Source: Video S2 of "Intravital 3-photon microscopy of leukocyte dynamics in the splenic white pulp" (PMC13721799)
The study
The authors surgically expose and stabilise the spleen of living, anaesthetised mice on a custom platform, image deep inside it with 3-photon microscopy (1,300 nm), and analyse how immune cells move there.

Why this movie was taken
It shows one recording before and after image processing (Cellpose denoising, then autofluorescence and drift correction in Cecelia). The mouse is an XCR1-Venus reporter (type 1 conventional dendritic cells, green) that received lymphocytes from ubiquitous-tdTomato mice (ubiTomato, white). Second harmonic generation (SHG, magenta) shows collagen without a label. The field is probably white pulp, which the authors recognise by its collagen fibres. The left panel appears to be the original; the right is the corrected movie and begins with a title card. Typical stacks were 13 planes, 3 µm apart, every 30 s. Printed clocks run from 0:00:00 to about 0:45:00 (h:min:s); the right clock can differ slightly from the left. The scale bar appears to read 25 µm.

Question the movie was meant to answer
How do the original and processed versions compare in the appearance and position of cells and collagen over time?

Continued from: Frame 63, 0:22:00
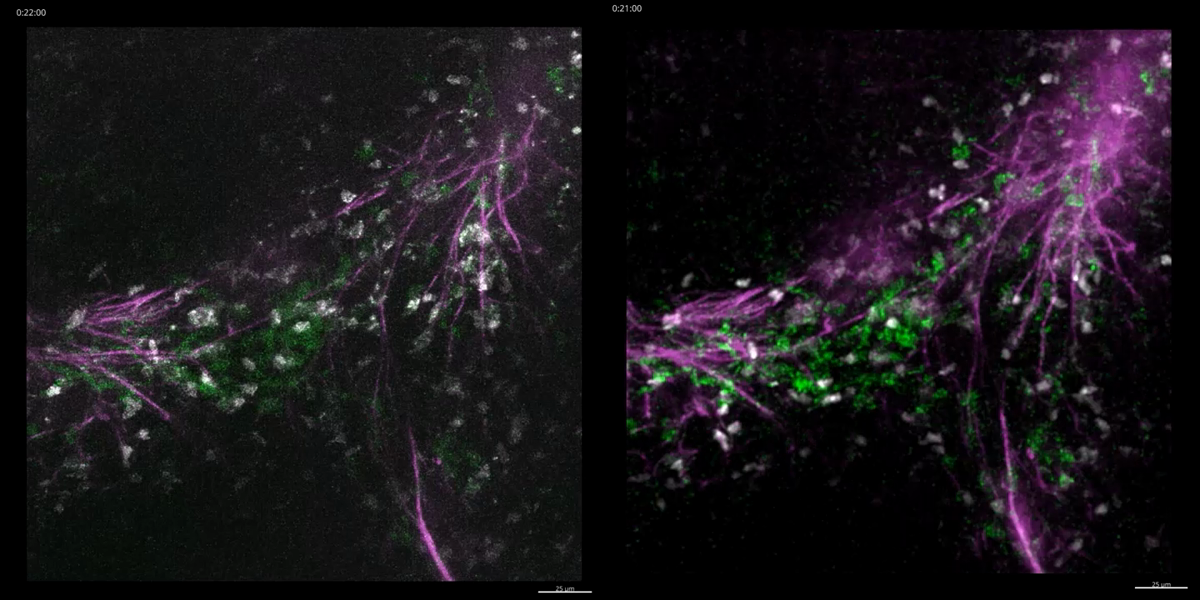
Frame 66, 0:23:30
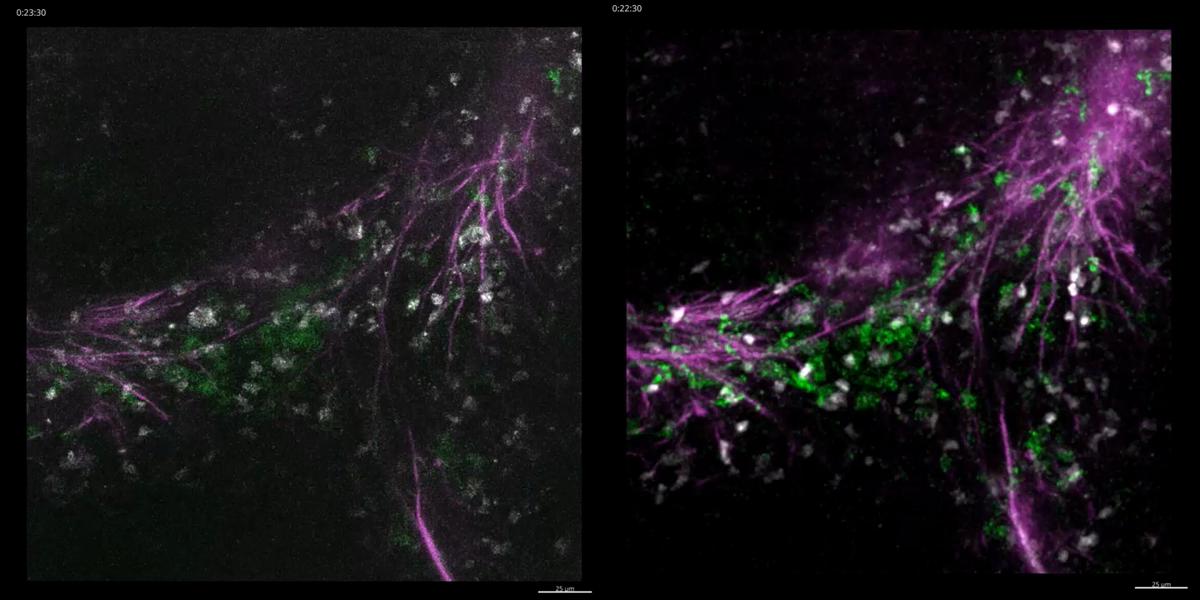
Around the central XCR1-Venus cluster, arrested and probing lymphocytes now share the same dendritic-cell territory. In the corrected view, the long-staying cell drifts only about 3 µm, flattening slightly and becoming paler by the end. Its visit now exceeds twelve minutes, although it may be slipping in depth.

At the cluster's lower edge, a lymphocyte that had been holding appears to creep about 9 µm onto a dense Venus patch, then slows and elongates there. This probably reflects scanning of dendritic-cell surfaces. An elongated neighbour gives way to a small group of bodies within 30 seconds, more likely through convergence or depth change than division.

Below the left bundle, two adjacent lymphocytes separate from roughly 7 to 14 µm, mainly as one moves away and then stops. Their pairing therefore looks transient. Another lymphocyte slides about 10 µm along the bundle's upper fibres, mostly in the last minute. Nearby collagen barely shifts, supporting independent crawling rather than a shared pull.

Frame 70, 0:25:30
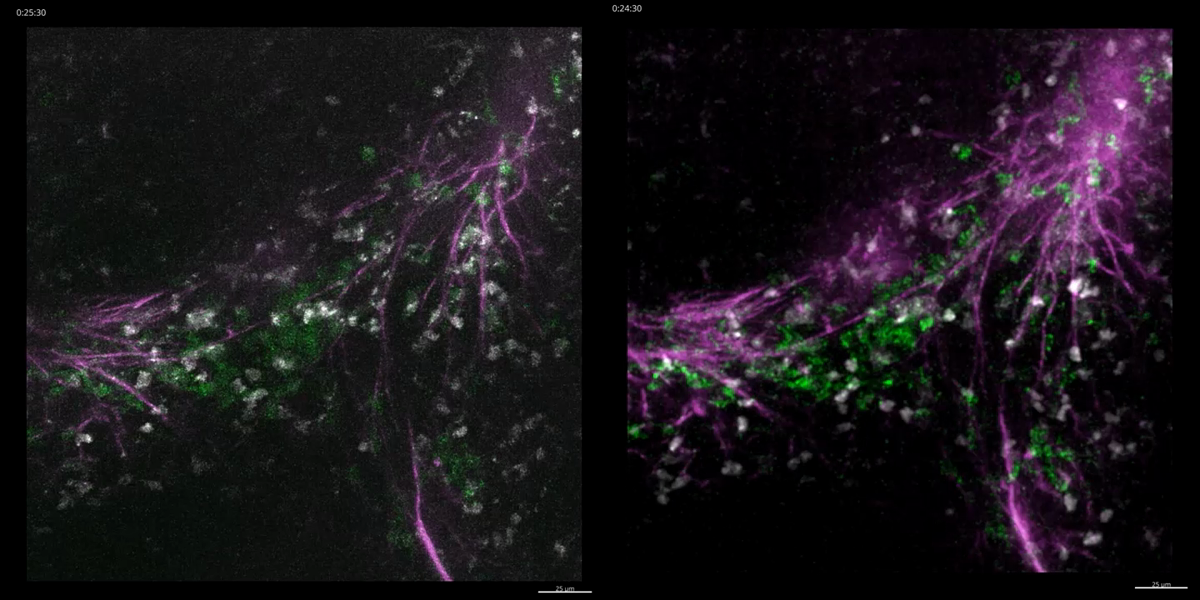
Lymphocytes around the dendritic cells are mostly pausing and probing now, and few are travelling far. In the corrected view, two lymphocytes in the lower part of the central XCR1-Venus cluster and a bright one just beyond its edge toward the upper bundle each stay within about 3 µm for two minutes. This fits arrest during scanning. The long-staying cell on the cluster turns elongated and pale, then bright again 2 to 3 µm away, so it may be starting to move. The lymphocyte that had crept onto the dense Venus patch is lost within 30 seconds, so that stop was brief or the cell changed depth.

Between the upper bundle's fibres, a bright lymphocyte goes from compact to hooked to lobed while creeping only about 9 µm, consistent with probing along stroma. On the outermost fibre, a bright group persists and broadens, while a round cell below it disappears midway.

Beside the thick strand, Venus signal spreads from a compact patch into a curved band. Dendritic cells may be extending processes while staying in place, though depth shifts or processing could also alter their outline.

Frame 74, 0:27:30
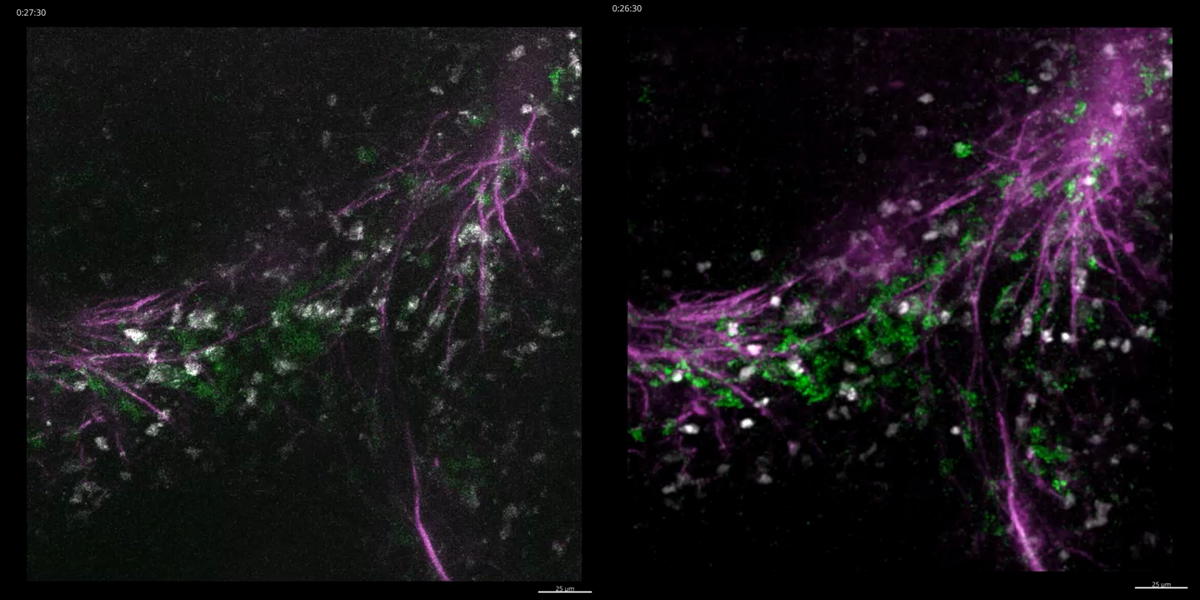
Lymphocytes at the dendritic-cell cluster are mostly holding, while others travel along collagen or part from neighbours. In the corrected view, two bright lymphocytes at the central Venus cluster's edge, facing the upper bundle, each stay within about 3 µm. The pair low in the cluster changes outline and neighbours but remains, and a bright lymphocyte joins the nearby dense Venus patch for the last minute. Between the left bundle's fibres, another brightens next to a small Venus body and settles. This fits sustained scanning, though it does not prove antigen recognition.

Along the upper bundle's fibres, one lymphocyte appears to creep about 15 µm toward the tips while another goes roughly 10 µm the other way. Opposite directions argue against drift or one shared attractant. Between the bundles, two pale bodies each stretch and resolve into two rounder ones 8 to 12 µm apart, more likely overlapping cells separating than division.

Venus beside the thick strand shrinks from its peak but still forms a band about 20 µm long at the end. The spread is therefore more than a single-frame flicker, although process extension, a second dendritic cell and a depth shift remain possible.

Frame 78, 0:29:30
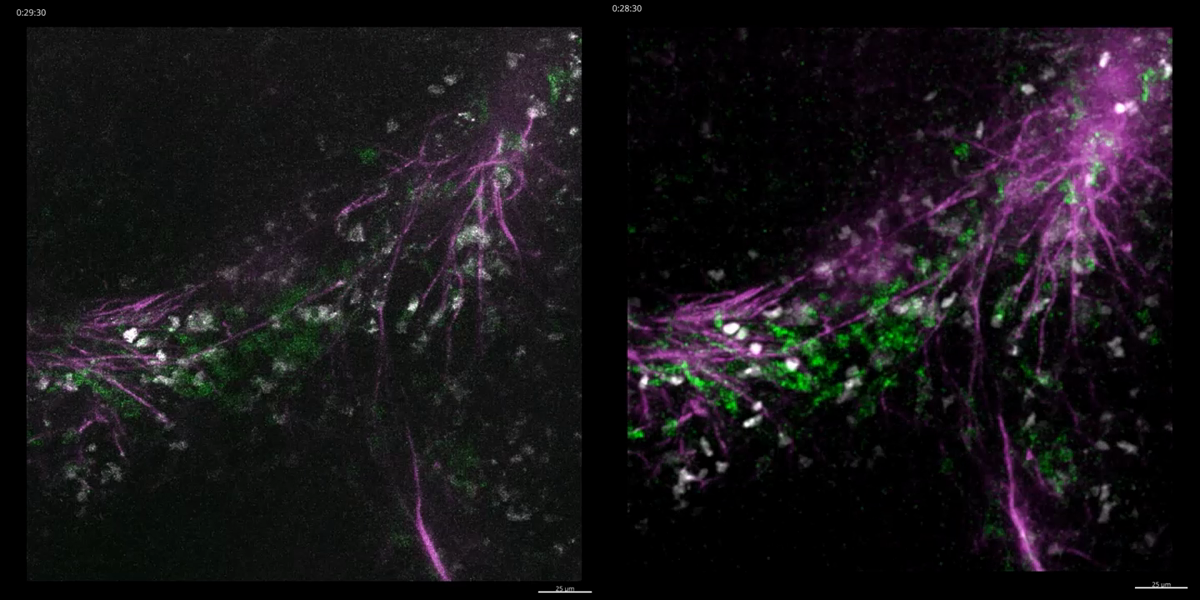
Lymphocytes at the dendritic-cell cluster are still mostly held, while those at the upper bundle's fibre tips quickly turn over. In the corrected view, the bright lymphocyte that joined the dense Venus patch stays within about 2 to 3 µm for two minutes, so it was not just passing through. One at the cluster's edge keeps its place but blurs into a granular band that itself never moves. Its neighbour turns from round to elongated and creeps about 7 µm toward the upper bundle, at 3 to 4 µm/min, probably resuming crawling after a pause.

Between the left bundle's fibres, the settled lymphocyte stays within about 2 µm, but its body becomes two-lobed and, within a minute, two rounded bodies touch side by side. A second cell arriving or rising into view is likely, and division cannot be excluded.

At the fibre tips, two bright lymphocytes draw together within 30 seconds, then fade and can no longer be followed. The isolated XCR1-Venus dendritic cell on the upper flank remains within about 2 µm as its outline alters and dims, consistent with a sessile cell, perhaps moving its processes.

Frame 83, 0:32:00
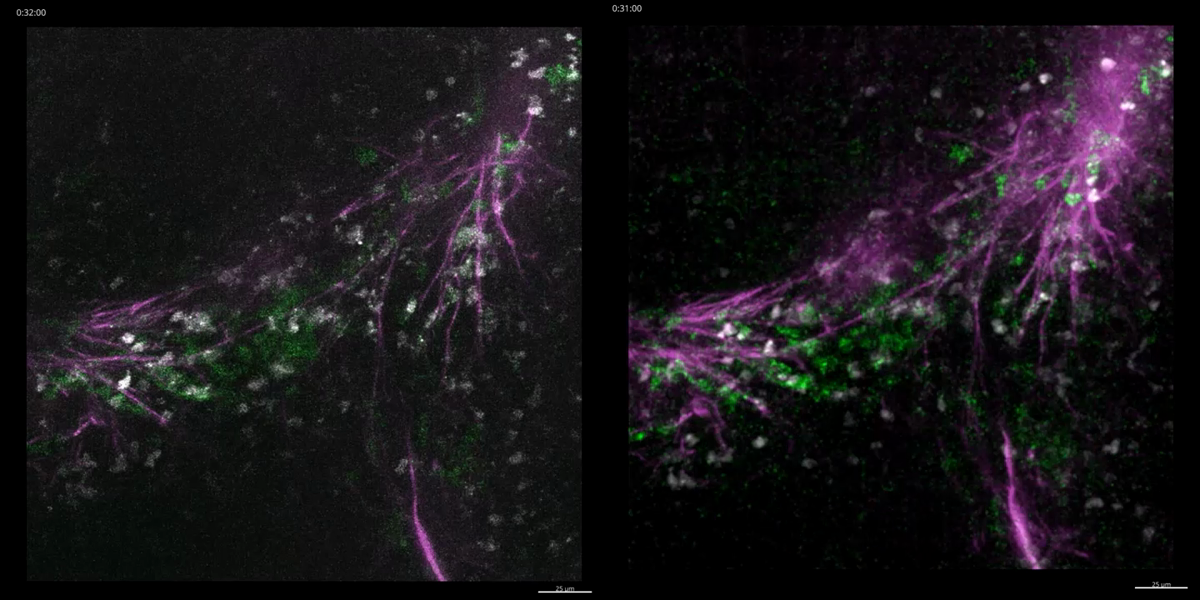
Lymphocytes in the left bundle are lingering, while visits end at the dendritic-cell cluster nearby. In the corrected view, the two adjacent bright lymphocytes between the bundle's fibres stay within about 3 µm, their outlines turning lobed before they dim. The larger has now been there for nearly five minutes. A third, slightly nearer the cluster, shifts only about 5 µm. Arrest or confinement fits better than crawling past. By contrast, a bright lymphocyte at the edge of the central XCR1-Venus cluster fades away, and the group below the bundle thins to a few pale cells.

Within the upper bundle, bright lymphocytes become prominent beside a row of dendritic cells and hold that site for about 90 seconds, probably scanning, although their route in is not seen.

Some losses may not be departures: the upper end of the thick collagen strand and several curved fibres also fade, and Venus beside the strand shrinks sharply, suggesting a slight depth shift. The isolated dendritic cell on the upper flank stays put, and the transient Venus speckle looks like processing noise.

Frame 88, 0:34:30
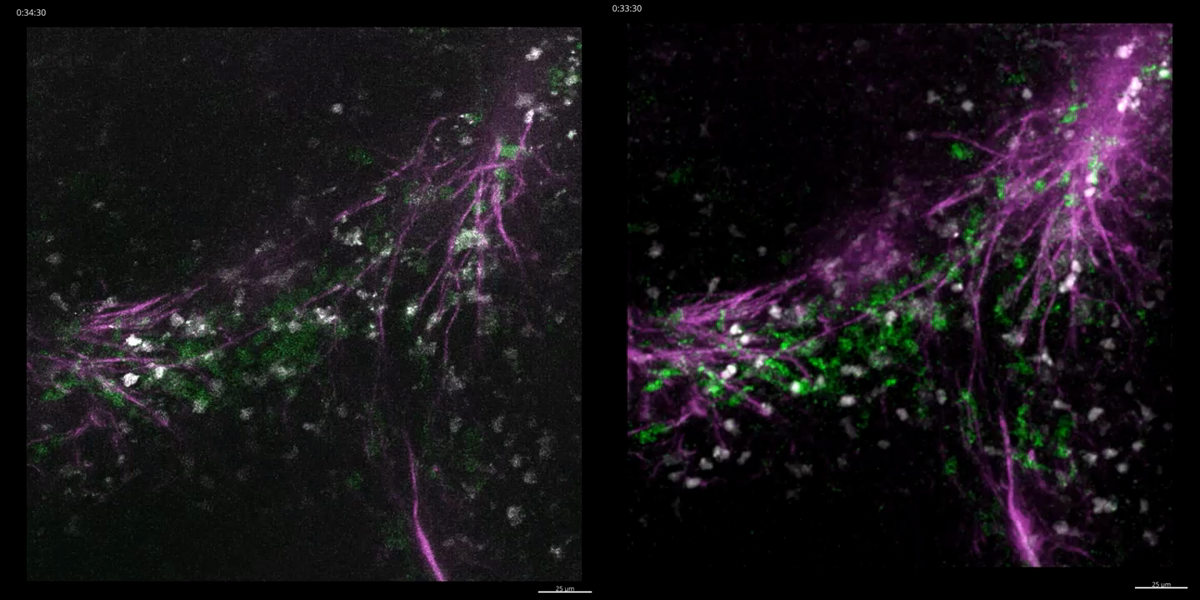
Lymphocytes remain held at several dendritic-cell and fibre sites, while others gather in the open zone around the thick strand. In the corrected view, the adjacent pair between the left bundle's fibres hardly moves, and a third bright lymphocyte, among the lower fibres, stays within about 4 µm for two minutes while its outline shortens from elongated to round. On the dense Venus patch, bright lymphocyte signal lasts two minutes but shifts back and forth by several micrometres, fitting a cell probing in place or neighbours alternating. Two bright cells stacked on one upper-bundle fibre tip also stay within about 5 µm for 90 seconds, longer than the visits seen there earlier.

Bright lymphocytes at the upper bundle's root rearrange at nearly every time point, probably crawling within dense stroma.

Beside the thick strand, more lymphocytes and a curved band of XCR1-Venus emerge together as nearby thin fibres sharpen. This shared gain favours a return in depth over recruitment, supporting the earlier suspicion that some losses were not departures. The isolated flank dendritic cell stays put.

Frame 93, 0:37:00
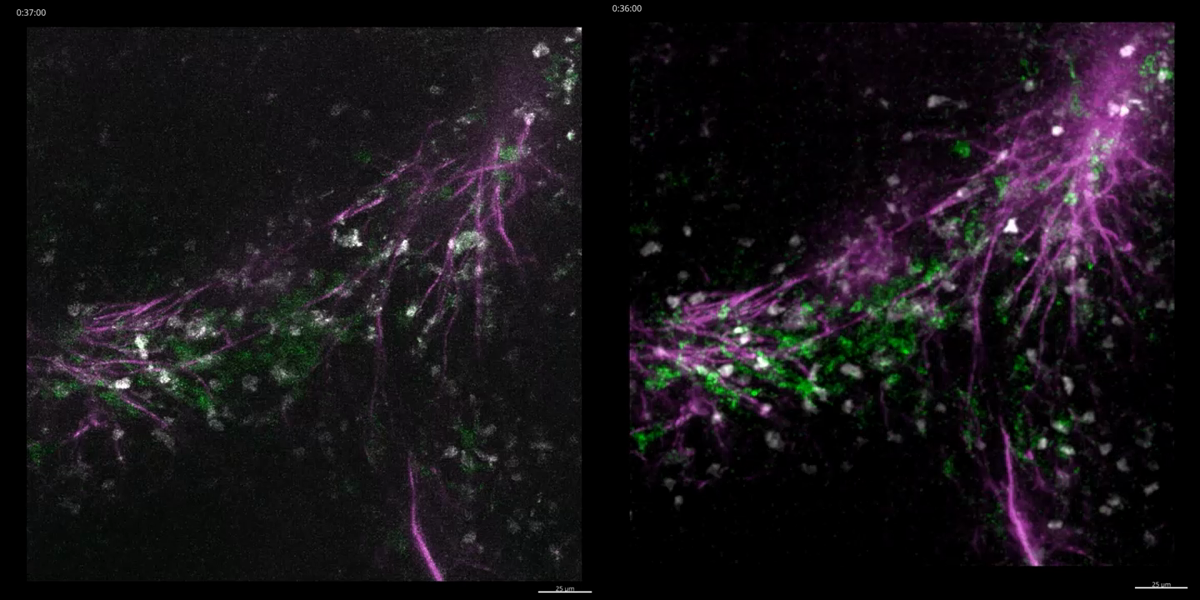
Lymphocytes at the dendritic-cell and fibre sites are again changing over, while a few stay anchored. In the corrected view, the bright lymphocyte on the dense XCR1-Venus patch holds for up to a minute, then stretches and slides about 6 µm off it in 90 seconds, growing paler. The patch stays behind, so this looks like a visit ending by crawling. The stacked pair on the upper-bundle fibre tip lasts longer: its lower cell spreads across the fibre and holds until 0:36:30, and both then dim.

Meanwhile, a bright lymphocyte becomes visible on that bundle's inner fibre, within 30 seconds and without a visible approach, and turns from elongated to lobed. The original, a minute ahead, shows it probably creeping about 11 µm along the fibre toward the central cluster in 90 seconds, roughly 7 µm/min. The collagen barely shifts, so this fits crawling on stroma after rising from another depth.

In the left bundle, the adjacent pair and the third lymphocyte keep their places. At the upper bundle's root, one lymphocyte stays within about 3 µm throughout. Venus beside the thick strand breaks into dimmer patches as fine fibres there fade, again favouring a depth shift. The flank dendritic cell remains in place.

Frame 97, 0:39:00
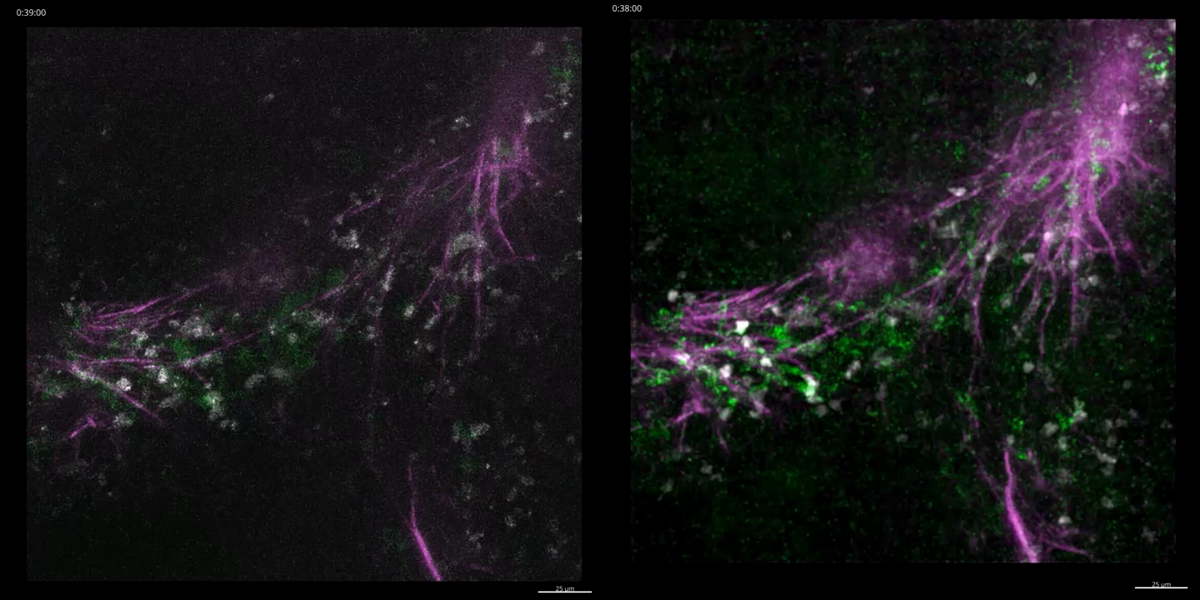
Lymphocytes on neighbouring collagen fibres of the upper bundle now split into crawling and arrested cells. In the corrected view, the bright lymphocyte on the inner fibre covers about 17 µm toward the central cluster in two minutes. It creeps at first, then speeds up to more than 10 µm/min as it turns from three-lobed to elongated and finally dims. This is probably the movement the original showed earlier, so it confirms the crawl rather than adding another cell. On a fibre about 20 µm away, a second lymphocyte holds within 1 µm for 90 seconds, arguing against tissue drift.

In the left bundle, the adjacent pair and the third lymphocyte stay within about 3 µm, so all three are now long visits. At the dense XCR1-Venus patch, bright lymphocyte signal returns in the last minute, either a new visit or a cell rising into view.

The flank dendritic cell keeps its place but almost fades out, while Venus speckle spreads over empty flanks just as the original becomes faint, so lost signal and processing are likelier than departure. The hazy collagen between the bundles becomes more prominent in both views, fitting another slight depth shift.

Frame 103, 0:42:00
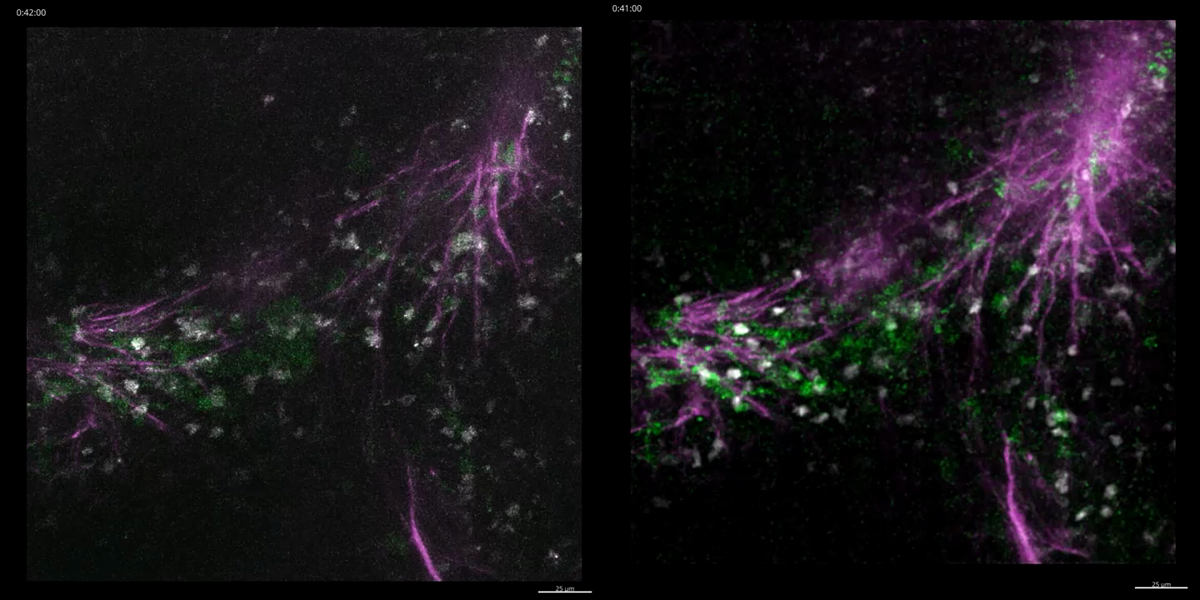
Lymphocytes continue to use the collagen-associated stroma in opposite ways: one travels along a fibre while others remain anchored. In the corrected view, the lymphocyte that began crawling on the upper bundle's inner fibre, if correctly followed through its faint moment, moves about 25 µm farther toward the fibre tip over three minutes. It surges, nearly stops midway, then advances again, alternately stretching and rounding up. Nearby collagen barely shifts, so this fits stop-and-go crawling, probably guided by reticular stroma.

By contrast, the left bundle's held lymphocytes stay within about 3 µm: the larger of the adjacent pair has kept its place for about fifteen minutes and the third for more than nine, if each is one cell. Such arrest does not need a visible dendritic cell, although Venus signal lies close by. Bright lymphocyte signal on the dense XCR1-Venus patch fades within a minute to a paler body at the patch's edge, so that close visit was brief or the cell changed depth.

The flank dendritic cell reappears in its former place within 30 seconds and remains intermittently visible, confirming that its earlier fading was signal loss rather than departure.

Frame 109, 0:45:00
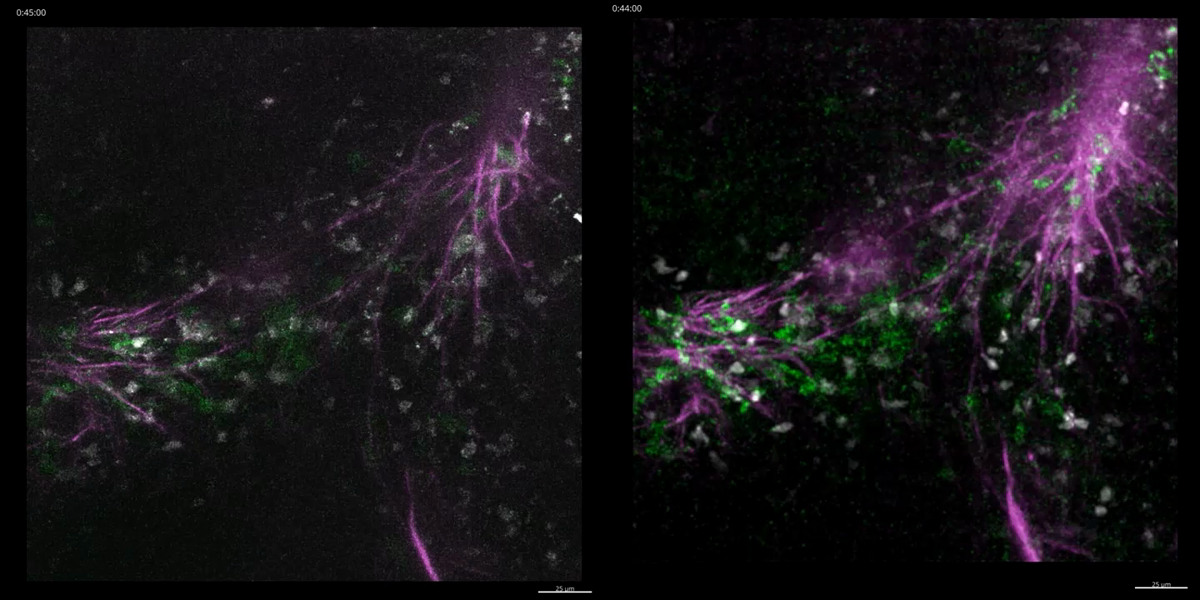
The lymphocyte on the upper bundle's inner fibre completes its run and slows where the fibre thins. In the corrected view, it covers about 20 µm toward the tip in 90 seconds, over half of that in the last 30 seconds, then bends into a hook and turns off the fibre, moving only a few micrometres. If it is one cell throughout, it has crawled nearly 65 µm along the fibre in seven minutes, at about 10 µm/min with pauses. The collagen barely shifts, so this is active crawling along stroma, followed by probing or a change of route.

In the left bundle, the larger of the adjacent pair stays within about 3 µm, extending its stay to nearly eighteen minutes. It is bright in the original too, so processing did not create it. The third held lymphocyte dims at the end after some twelve minutes, and the neighbour below elongates and shifts away.

Beside the thick strand, XCR1-Venus brightens around lymphocytes for one time point, then falls, so stable contact is not shown. Dendritic-cell clusters otherwise stay put to the end, with lymphocytes exchanging around them and no common direction of attraction visible.

